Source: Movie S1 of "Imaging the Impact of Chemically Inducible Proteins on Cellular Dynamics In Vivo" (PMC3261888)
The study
The authors combine time-lapse imaging with a chemical system meant to control the level of a chosen protein in human breast cancer cells, in culture and in chick embryo xenografts. The protein is fused to the FKBP destabilization domain (DD), a tag that binds the small molecule Shield-1.

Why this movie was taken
It is part of the basic test of the system in culture, using a fluorescent protein alone as the target. The cells are MDA-MB-231-luc-D3H2LN (231LN) human breast carcinoma cells stably expressing zsGreen-DD (green, the tagged protein) and tdTomato (red, constitutive, marks the cells). Four panels: top row vehicle (ethanol in medium), bottom row 1.0 µM Shield-1; left column green, right column red. The two rows are different fields of cells. Fluorescence time-lapse, one image every 15 min; the printed clock runs from 00:00 to 23:00 hrs. Scale bars 50 µm.

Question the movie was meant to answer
How do the level and the location of the zsGreen-DD signal in the cells behave over time with vehicle and with Shield-1?

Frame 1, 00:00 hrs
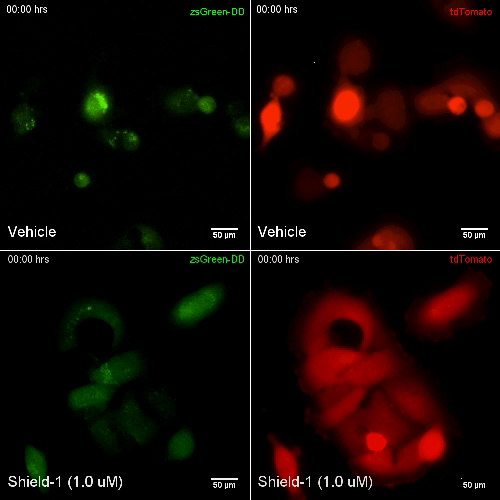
These breast carcinoma cells continuously make two fluorescent proteins with different fates. tdTomato is untagged, so it accumulates and outlines each cell. zsGreen-DD carries an FKBP-derived domain that, from other work, folds poorly without ligand and sends the fusion to the proteasome. Shield-1 binds this domain and stabilizes it, so synthesis should outpace destruction and the protein should build up. The experiment tests how quickly that balance shifts, and where in the cell the rescued protein goes.

At time zero, both fields hold only modest zsGreen-DD, so degradation appears incomplete. Under vehicle, many cells are rounded; several concentrate the protein in puncta clustered on one side, while others show a weak diffuse signal. The puncta might be aggregates or degradative compartments, but no marker here identifies them. In the Shield-1 field, where many cells are spread in a contacting island, zsGreen-DD is mostly diffuse, with puncta in a few cells. One cell bends around a void lacking both proteins, probably a large vacuole.

The two reporters do not match cell for cell: a compact, tdTomato-rich cell in the island has little zsGreen-DD, suggesting variable expression or turnover. Because the fields contain different cells, their starting difference cannot be credited to Shield-1; change within each field is the informative comparison.

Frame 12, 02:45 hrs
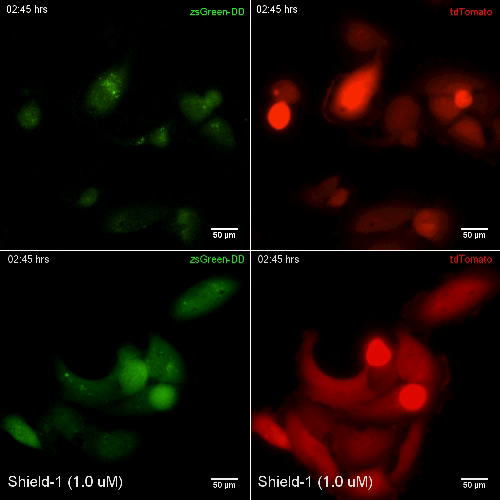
Shield-1 appears to be starting to shift the balance toward zsGreen-DD accumulation: averaged over the cells, the displayed signal roughly doubles while tdTomato stays level, as expected if newly made protein escapes degradation. The gain is uneven. Several island cells now carry a stronger, mostly diffuse signal, while the isolated cell above the island has not yet gained zsGreen-DD relative to its tdTomato. Rounding also stacks more cytoplasm in the light path, so the brightest compact cells overstate the rise. One of them is rich in zsGreen-DD but poor in tdTomato, so thickness alone cannot explain its signal.

Under vehicle, zsGreen-DD stays low. The initially brightest cell dims as it elongates, but its signal summed over the whole cell falls only by about a fifth, so spreading accounts for much of the change. Its tdTomato is clipped and cannot serve as a thickness reference, so clearance of the residue is possible but not shown. Its clustered puncta persist.

The island is also remodelling: a tdTomato-rich cell rounds up, briefly becomes three-lobed, then compacts again, perhaps through blebbing; a completed division is not evident. The void opens to the outside, leaving a crescent-shaped cell, so it was more likely a gap bordered by cells than the vacuole suggested earlier.

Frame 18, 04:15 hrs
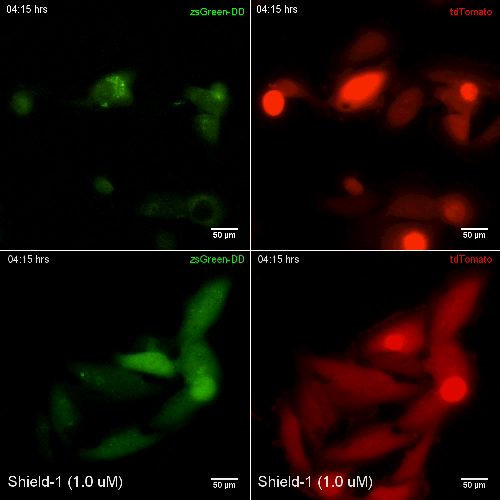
Shield-1 continues to favour zsGreen-DD accumulation. The zsGreen-DD-rich, tdTomato-poor cell flattens from a compact body into a spindle yet stays bright, so rounding did not create its high level. A lower island cell also brightens, although its narrowing may concentrate the signal. The protein remains mostly diffuse, with a few puncta persisting in the former crescent cell, and expression still varies between neighbours.

Under vehicle, zsGreen-DD stays low and clustered puncta persist. A small round cell with zsGreen-DD but little tdTomato migrates up to the large punctate cell at 03:15-03:45 and begins to overlap it by 04:15. One lower cell develops a zsGreen-DD ring around a centre that retains tdTomato. This could be nuclear exclusion of the larger zsGreen complex, or a second, zsGreen-poor cell lying over or inside it; cell boundaries are needed to decide.

The Shield-1 cells stay motile: the crescent straightens as its arm retracts, and the isolated cell reaches the island by about 03:30. The tdTomato-rich rounded cell respreads around a bright core without visibly separating into daughters, further weakening division as the explanation for its earlier lobes.

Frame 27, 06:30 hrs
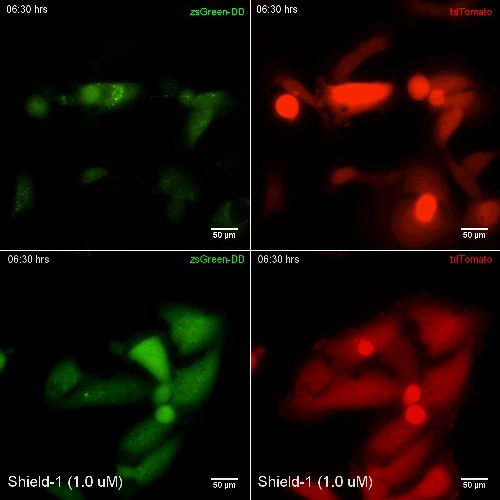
Under Shield-1, zsGreen-DD stays stable as cells change shape. The upper island cell spreads from a spindle into a broad polygon without obvious dimming, although thinning should weaken its signal. The tdTomato-poor cell stays brightest for zsGreen-DD as it becomes a wedge. The protein is still mainly diffuse, so added stability does not visibly push it into aggregates; the former crescent cell keeps its few puncta.

An island cell that has been a sphere since about 00:30 is still one at 06:15, and by 06:30 two smaller, equally tdTomato-rich spheres touch in its place. This is probably a mitosis completing after nearly six hours of rounding, an unusually slow one; the daughters' unequal zsGreen-DD may reflect focus.

Under vehicle, zsGreen-DD stays low even in the lower cell with an intense tdTomato core, as expected if degradation holds it down, although tdTomato does not report how strongly zsGreen-DD itself is made. The elongated cell retains clustered puncta beside a diffuse round body. That body is probably the small tdTomato-poor cell that slid over it between 04:15 and 04:45, not its nucleus. Nearby, one flattened cell rounds up by 05:30, while a small round cell breaks into lobes at 05:45, then compacts: blebbing, perhaps apoptotic.

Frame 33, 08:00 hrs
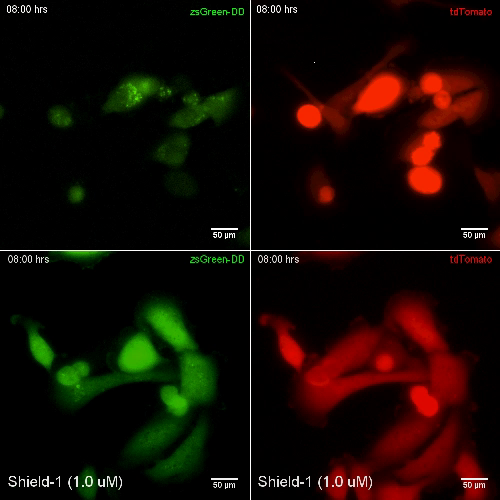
Under Shield-1, zsGreen-DD is still accumulating, mainly as diffuse protein. The tdTomato-poor cell remains among the brightest as it turns from a wedge into a compact triangle, and the upper cell brightens too, although contraction thickens both. A zsGreen-rich cell enters from outside, elongates and reaches the island. The left island cell rounds by 07:00, becomes lobed and forms two adjacent bodies by 07:30, probably a division, although no DNA marker confirms it. The earlier central pair stays rounded and by 08:00 begins to overlap, so its expected respreading has not yet begun.

Under vehicle, the broad lower cell retracts abruptly between 07:45 and 08:00 into a large, rounded, tdTomato-rich body beside two smaller lobes; it may be entering mitosis. Even at this thickness its zsGreen-DD is barely detectable, consistent with continued degradation or with weak expression in this cell. Puncta persist in the neighbouring elongated cell as it shortens.

The bright tdTomato "cores" noted earlier in both fields were probably separate rounded cells: the Shield-1 one shifts over a neighbour, and the vehicle one stays distinct as the flat cell retracts.

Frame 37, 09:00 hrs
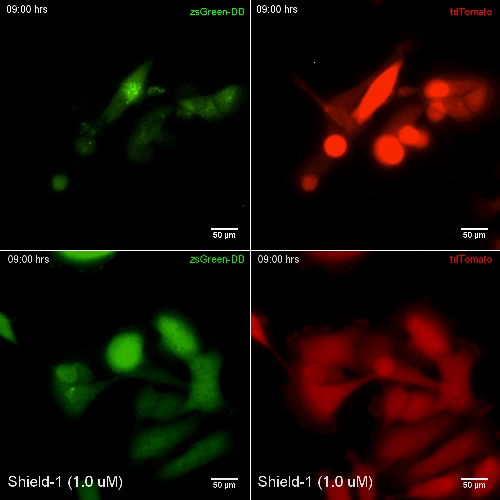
Under Shield-1, zsGreen-DD remains high and mostly diffuse while the cells reshape, with no clear further rise this hour. The tdTomato-poor cell rounds up and stays brightest for zsGreen-DD. The central pair overlaps as one sphere around 08:15-08:30, then flattens by 09:00 into two adjoining cells. That respreading as two cells supports a completed mitosis. Both reporters dim together as the pair flattens, so thinning rather than renewed degradation probably explains its lower zsGreen-DD. The former crescent cell keeps its puncta as its bridge narrows, and the cell that reached the island moves away, trailing a thin process.

Under vehicle, tdTomato-rich round cells still show little zsGreen-DD, consistent with ongoing clearance or weak expression; the large one stays a smooth sphere. The elongated cell narrows into a spindle, gathering its puncta into a tight central cluster; crowding, and the small cell lying over it, could explain the brighter spot without more protein. A neighbouring round cell blebs violently at 08:30 but is smooth again by 09:00. This probably reflects transient cortical contraction, though early apoptosis remains possible.

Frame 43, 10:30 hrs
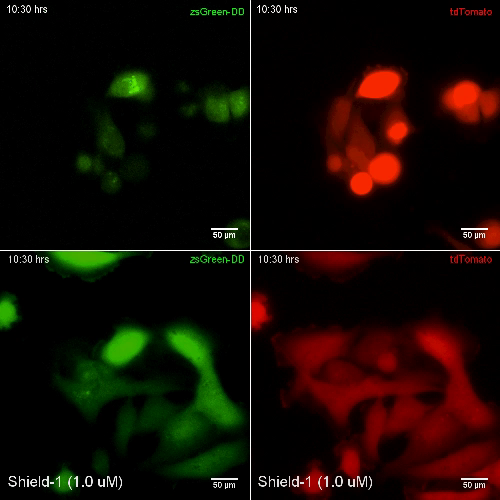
Shield-1 keeps zsGreen-DD high and mostly diffuse as the island spreads, and the protein edges up again relative to tdTomato, although part of that comes from bright cells pushing in at the margin. The tdTomato-poor cell flattens from a sphere into an oval and remains among the brightest; the upper cell and its polygonal neighbour stretch into a continuous bright band. The central pair separates into two elongated cells, strengthening the mitosis interpretation. The former crescent cell broadens its bridge and keeps a few puncta, while the brighter round body beside it spreads and dims, probably by thinning. The departed cell re-enters, compact and ruffled or blebbing.

Under vehicle, zsGreen-DD stays low. The spindle cell contracts into a ruffled oval, its puncta still clustered. The bilobed cell blebs around 09:45 and becomes compact, while two tdTomato-rich spheres meet without dividing.

A small round tdTomato-positive body in the Shield-1 island still has little zsGreen-DD. Low zsGreen-DD in individual vehicle cells therefore cannot be credited to degradation alone; weak expression could contribute.

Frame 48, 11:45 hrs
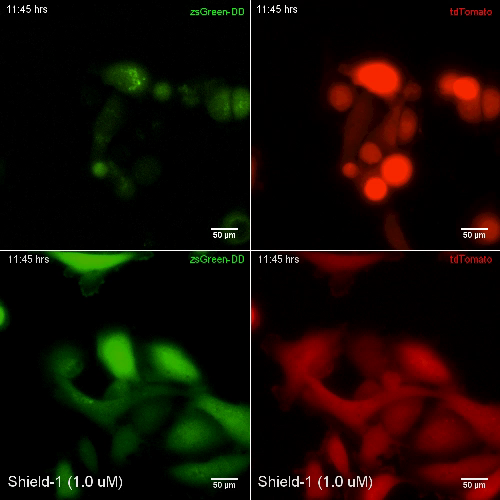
Under Shield-1, zsGreen-DD still creeps upward relative to tdTomato across the field, so synthesis probably continues to outpace the slowed degradation. The brightest cells sit at the display ceiling, so their apparent steadiness cannot be read as a plateau. The tdTomato-poor cell rounds by about 11:00, then draws out into a wedge and stays the brightest for zsGreen-DD. The upper cell detaches from its polygonal neighbour, breaking their bright band. The former crescent cell bends around a reopened gap by 11:45, its puncta now sparse. At the top edge, a cell extends a ruffled protrusion containing zsGreen-DD, so the rescued protein reaches newly formed cell edges.

Under vehicle, zsGreen-DD stays low. The punctate cell rounds, then respreads, and its tight cluster loosens into separate dots, so these are discrete bodies that are repositioned as the cell reshapes. A small, tdTomato-poor cell with clear zsGreen-DD emerges beside it at 11:00, probably the one that slid over it earlier, while tdTomato-rich spheres remain almost empty of it, reinforcing variable expression or turnover. The largest of these has now been spherical since 08:00. Between 11:30 and 11:45 one tdTomato-rich round cell spreads and dims, probably by thinning, as an elongated neighbour apparently rounds up.

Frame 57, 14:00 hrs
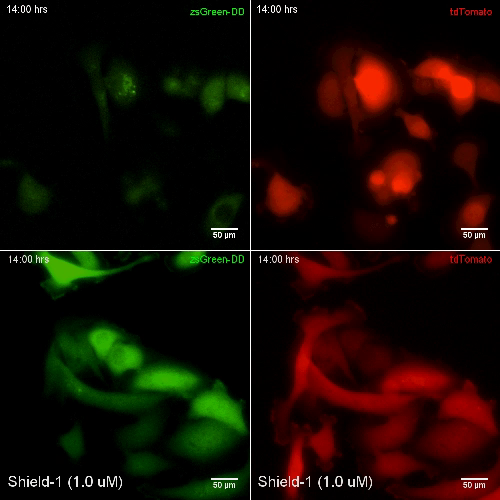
Under Shield-1, the brightest zsGreen-DD cell of the island divides, and the stabilized protein passes to both daughters. This tdTomato-poor cell rounds into a sphere by 12:30, becomes two touching spheres by 13:00 that move apart by 13:15, then respreads by 14:00 as a reconnected pair. Both halves stay rich in zsGreen-DD and poor in tdTomato, making this the movie's clearest likely mitosis so far. Rounding to separation takes less than an hour, far quicker than the earlier central cell. The daughters look somewhat dimmer as they flatten, which need not mean loss of protein. Elsewhere zsGreen-DD keeps rising slowly relative to tdTomato and stays diffuse; the arched former crescent cell keeps little more than a single punctum.

Under vehicle, zsGreen-DD stays low through a probable division of its own. The large tdTomato-rich sphere, round since 08:00, is gone at 12:00 and two smaller bodies lie in its place, both with faint zsGreen-DD. They round by 12:30 and overlap again in one broad body from 13:15, so their separation is not secure. The punctate cell keeps its cluster, while another tdTomato-rich sphere flattens and dims between 13:00 and 13:30. In the lower corner, a spread cell carries a zsGreen-DD ring around a tdTomato-filled oval, consistent with nuclear exclusion, though an overlying cell remains possible.

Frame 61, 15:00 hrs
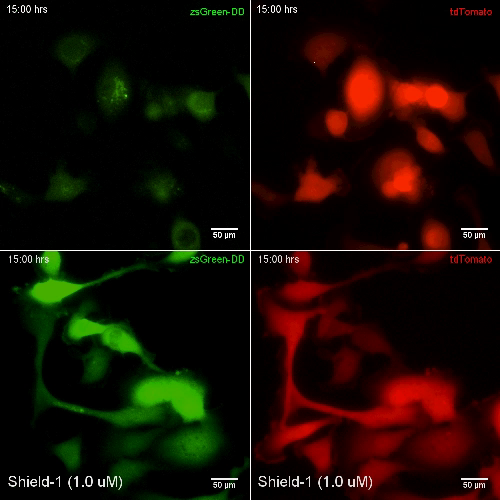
Under Shield-1, zsGreen-DD stays high as the island loosens and a wide gap opens. The former crescent cell is drawn into a thin bridge, where several puncta are again visible, so the fading noted at 14:00 was probably focus or thickness rather than loss. The upper cell and its neighbour join into one arch that brightens for both reporters, pointing to thickening more than new protein. The daughters elongate, still zsGreen-rich, and one has a ring around a paler centre. A tdTomato-rich cell below the island rounds by 14:30 and respreads with almost no zsGreen-DD. Shield-1 cannot rescue a protein that is barely made, so low expression is likely here.

Under vehicle, zsGreen-DD stays low and the puncta remain clustered as their cell elongates. The corner cell's ring travels with it as it rounds up, and tdTomato fills the centre. A cell beside the punctate one, retracting from a spindle, shows a similar faint ring. This favours nuclear exclusion of zsGreen-DD over an overlying cell, although no nuclear marker confirms it.

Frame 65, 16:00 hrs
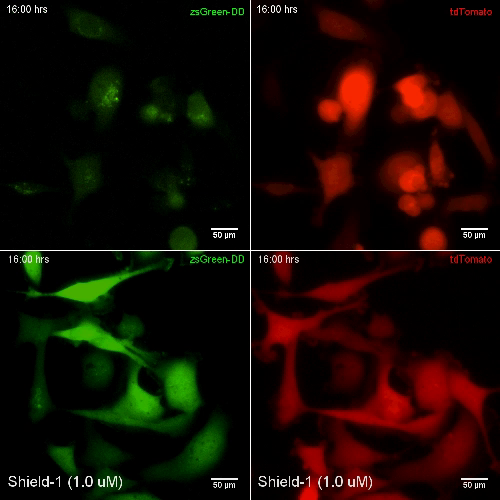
Under vehicle, the corner cell is probably entering mitosis, which would explain its zsGreen-DD ring. The ring persists while the cell is elongated at 15:30 and is still faint as it rounds at 15:45, then gives way to nearly even signal in the 16:00 sphere. Nuclear-envelope breakdown would let the excluded protein fill the centre, strengthening the nuclear-exclusion reading; focus or rounding alone remains possible. Overall zsGreen-DD stays low and the puncta persist. The lower cell group resolves into several round bodies that stay apart from 15:15, with small fragments nearby, suggesting apoptotic break-up, although separating neighbours could look similar.

Under Shield-1, zsGreen-DD remains high and mostly diffuse. The bright arch pinches by 15:30 and opens into two cells around a gap; both reporters dim together, so thinning, not renewed degradation, probably explains it. The daughters stretch into overlapping spindles, and the top cell advances along its process, with zsGreen-DD reaching the ruffled tip. Puncta now lie in the left column beyond the tapering bridge.

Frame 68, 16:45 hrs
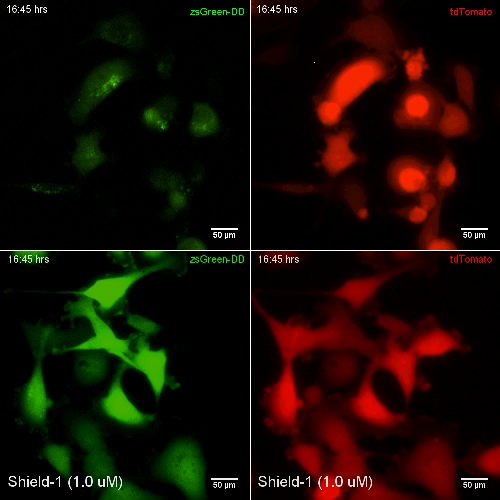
Under Shield-1, adhesion and contractility remodel the island while zsGreen-DD stays high. Around the large gap, the lower bridge lasts through 16:30, then is gone by 16:45: the left column pulls into a teardrop with a blebbed or ruffled edge, and the lower cell shortens. Both reporters brighten in the left column, so cytoplasm is probably thickening rather than zsGreen-DD rising. The daughters become branched, still zsGreen-rich and tdTomato-poor. To their right, a tdTomato-rich cell retracts its long tail into a compact ruffled body yet shows almost no zsGreen-DD despite that thickening, strengthening the low-expression explanation.

Under vehicle, zsGreen-DD stays low; the punctate cell lengthens and its puncta align along it. Beside the lower group, a spindle breaks into lobes at 16:15-16:30 but is a smooth oval by 16:45, so the apoptotic break-up suggested at 16:00 was more likely reversible blebbing, at least there. An upper cell has now become lobed too. The rounded corner cell drifts partly out of view, leaving its suspected mitosis unconfirmed.

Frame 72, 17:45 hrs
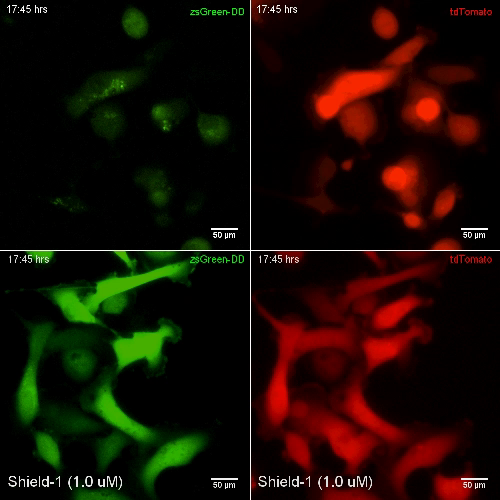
Under Shield-1, zsGreen-DD stays high while the island's cells detach and migrate, so the stabilized pool persists through vigorous remodelling. Of the two cells enclosing the oval gap, the upper one keeps a thin tether to the lower through 17:00 and has withdrawn it by 17:15. It compacts, then extends a ruffled protrusion outward by 17:45, probably as released rear tension and actin-driven protrusion repolarize it. The tdTomato-poor daughters part here: one slides onto this cell by 17:30, so part of its zsGreen-rich outline is a second cell, while the other stays beside the top cell, joined by a strand that thins through 17:45. The lower cell elongates. The broad cell below narrows after 17:15 and brightens in both reporters, indicating thickening. The neighbouring tdTomato-rich cell spreads, rounds at 17:30 and elongates, with almost no zsGreen-DD throughout.

Under vehicle, the top cell carries a fine zsGreen-DD ring around a dimmer, tdTomato-filled centre through 17:15. By 17:30 it contracts into an oval, both reporters brighten, and zsGreen-DD fills it evenly, as expected if a nucleus that excluded the protein has broken down at mitotic entry. Its brightening need not mean less degradation. Below it, the lobed cell becomes a smooth spindle by 17:30, favouring reversible blebbing over apoptosis. The large punctate cell keeps its puncta, and overall zsGreen-DD remains low.

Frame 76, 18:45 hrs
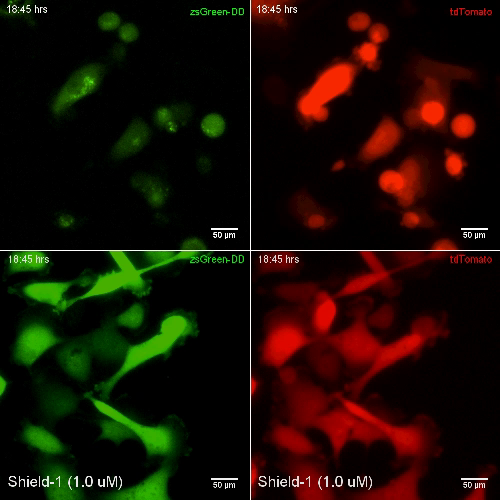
Under vehicle, the top cell completes a division, so its contraction before 17:45 was mitotic rounding and the loss of its zsGreen-DD ring at 17:30 probably marked nuclear-envelope breakdown. It becomes spherical by 18:00, and two smaller touching spheres replace it by 18:30. Both inherit a similar weak, diffuse zsGreen-DD signal; division partitions this residual pool without clearing it. The right-hand cell also rounds into a smooth sphere by 18:15 and brightens in both reporters. It may be entering mitosis, but has not divided. The punctate cell retracts its tapered end and keeps its puncta clustered, while a thin lower-left cell pulls its own puncta into a compact body. Overall zsGreen-DD remains low.

Under Shield-1, zsGreen-DD stays high as cells polarize. The upper cell beside the gap, with one tdTomato-poor daughter lying along its front, elongates and draws out a thin rear; the lower cell narrows likewise, facing away from it. The left column broadens abruptly by 18:45. The strand between the daughters is gone by 18:00, and the second daughter draws away from the tdTomato-richer top spindle it had touched; both stay zsGreen-rich. The mobile tdTomato-rich cell again compacts with almost no zsGreen-DD.

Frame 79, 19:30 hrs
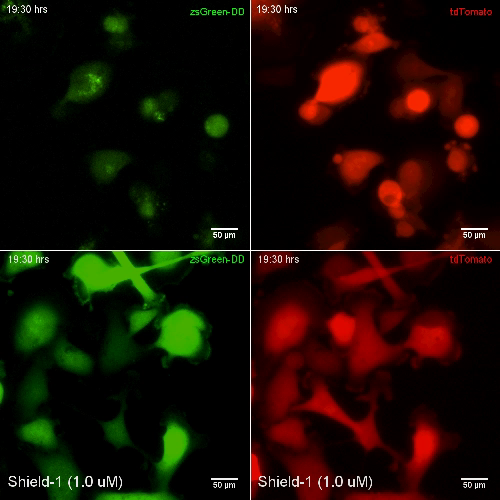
Under Shield-1, zsGreen-DD stays high and mostly diffuse while the two cells that polarized away from each other release their rears. Their thin tails last through 19:00 and are gone by 19:15, probably as rear adhesions let go and contractility pulls the cytoplasm forward. The upper cell, still carrying a tdTomato-poor daughter on its far side, becomes compact with a ruffled, zsGreen-containing rim; the lower thickens by 19:30. Their retreat exposes two tdTomato-containing cells: one has modest zsGreen-DD, while its spindle neighbour has almost none, so response still varies between cells under the same Shield-1 dose. The other daughter overlaps the top spindle again, so the two daughters are now well apart.

Under vehicle, zsGreen-DD stays low. The new daughters remain weak and the punctate cell keeps its cluster as its body rounds up ahead of a thinning tail. The right-hand sphere still has not divided after over an hour, leaving mitosis unproven. Below it, a blebbing cell dims and is ringed by small round bodies by 19:30, which may be apoptosis, though earlier blebs reversed. A lower round cell shows a tdTomato-poor inner compartment, perhaps a vacuole or an engulfed cell.

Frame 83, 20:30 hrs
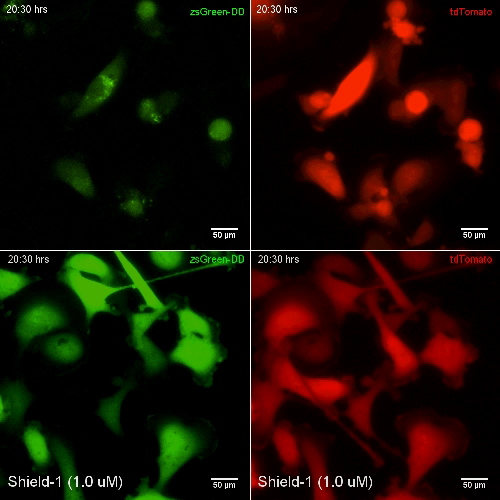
Under Shield-1, zsGreen-DD stays high and mostly diffuse as the island opens and its cells crawl apart. The compact, tdTomato-rich cell rounds by 19:45, slips downward and stretches into a spindle by 20:15, leaving a gap. It has almost no zsGreen-DD whether thick or thin, so low expression remains the likely reason. Its polygonal neighbour narrows and brightens in both reporters, indicating thickening. The cell with the shed tail fans out behind a thin lamella and dims in both, consistent with flattening. The ruffled upper body resolves into a tdTomato-poor part, the daughter that joined it at 17:30, and a tdTomato-richer cell; a dark cleft separates them by 20:00 and both stay rich in zsGreen-DD.

Under vehicle, zsGreen-DD stays low. The punctate cell becomes a spindle with its puncta still clustered centrally, and the right-hand sphere remains undivided. Below it, the blebbing cell smooths into a tapered body by 20:30, weakening the apoptosis suggested at 19:30.

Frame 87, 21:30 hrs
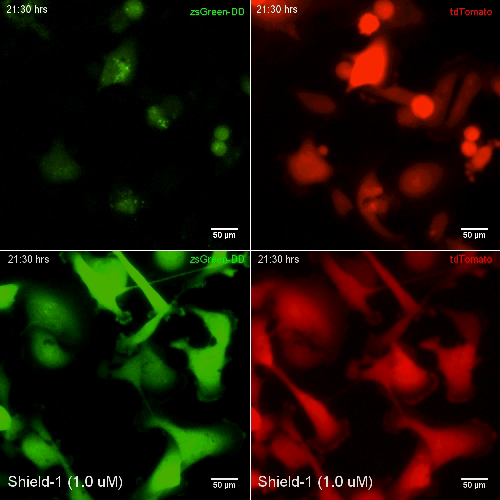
Under vehicle, the right-hand cell finally divides, so its long-held sphere was mitotic after all, correcting the doubt at 19:30. Two touching, smaller spheres replace it by 21:00 and remain at 21:30. Rounding for over two and a half hours suggests a slow mitosis, perhaps from delayed chromosome alignment or imaging stress. Both daughters inherit similar weak zsGreen-DD. The punctate cell shortens from a spindle into a polygon with its puncta still clustered, and overall zsGreen-DD stays low.

Under Shield-1, zsGreen-DD stays high and diffuse as cells release attachments. The mobile tdTomato-rich cell spans its neighbours at 21:15, then loses its right arm and elongates behind a ruffled front by 21:30, still almost without zsGreen-DD. The central spindle cell withdraws its long upper process and fans into a broad lamella, keeping only moderate zsGreen-DD. The overlapping zsGreen-rich pair also thins and retracts its upper arm while its lower ruffled edge stays filled with zsGreen-DD.

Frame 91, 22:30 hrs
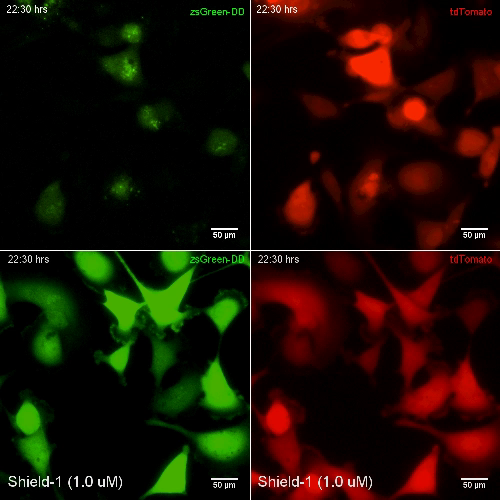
Under vehicle, the right-hand daughters re-adhere and flatten together. The two spheres persist through 21:45, broaden against each other by 22:00, and look like one oval by 22:15. They may simply overlap, but furrow regression into a binucleate cell is possible, so the completed division reported at 21:30 is less certain. zsGreen-DD puncta stand out in one half by 22:00 and near the middle of the oval at 22:30, suggesting that clustered bodies re-form, or return to focus, after mitotic rounding. Overall zsGreen-DD remains low, and the large punctate cell keeps its cluster.

Under Shield-1, zsGreen-DD stays high and mostly diffuse as contacts break. The zsGreen-rich pair pulls apart into a tdTomato-poor cell and a tdTomato-richer one joined only by a thread, confirming two cells. Beneath the bright spindle, its apparent arm snaps into a compact body by 21:45, then respreads: it was a separate cell, and stays zsGreen-rich. Meanwhile another zsGreen-rich cell arrives to meet the spindle. The mobile tdTomato-rich cell rounds up, then elongates toward the lower edge, still almost without zsGreen-DD.

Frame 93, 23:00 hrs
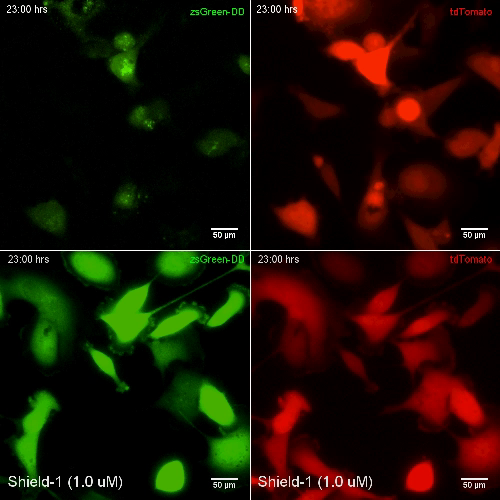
Under Shield-1, zsGreen-DD ends at its highest, mostly diffuse and filling cell bodies and ruffled edges as cells release and rebuild attachments. Relative to tdTomato it is still rising in the last hour, and about a quarter of the cell area is clipped, so no plateau has been reached that this movie can show; bright cells entering the field add to the rise. The thread joining the zsGreen-rich pair is gone by 22:45, and each cell becomes compact and elongated. The central star resolves into separate cells: one loses its long upper process, probably by rear release, then lengthens with ruffled margins. The left sphere respreads and dims in both reporters, consistent with thinning. The mobile tdTomato-rich cell at the lower edge remains almost without zsGreen-DD, beside a compact cell that is rich in both.

Under vehicle, zsGreen-DD remains low and conspicuously punctate, including in a cell briefly entering at the top. The right-hand pair flattens into one broad oval with a single line of puncta, favouring furrow regression, though overlap remains possible. Overall, Shield-1 sustains a diffuse pool while vehicle leaves a weak residue, as expected if ligand binding blocks degradation.

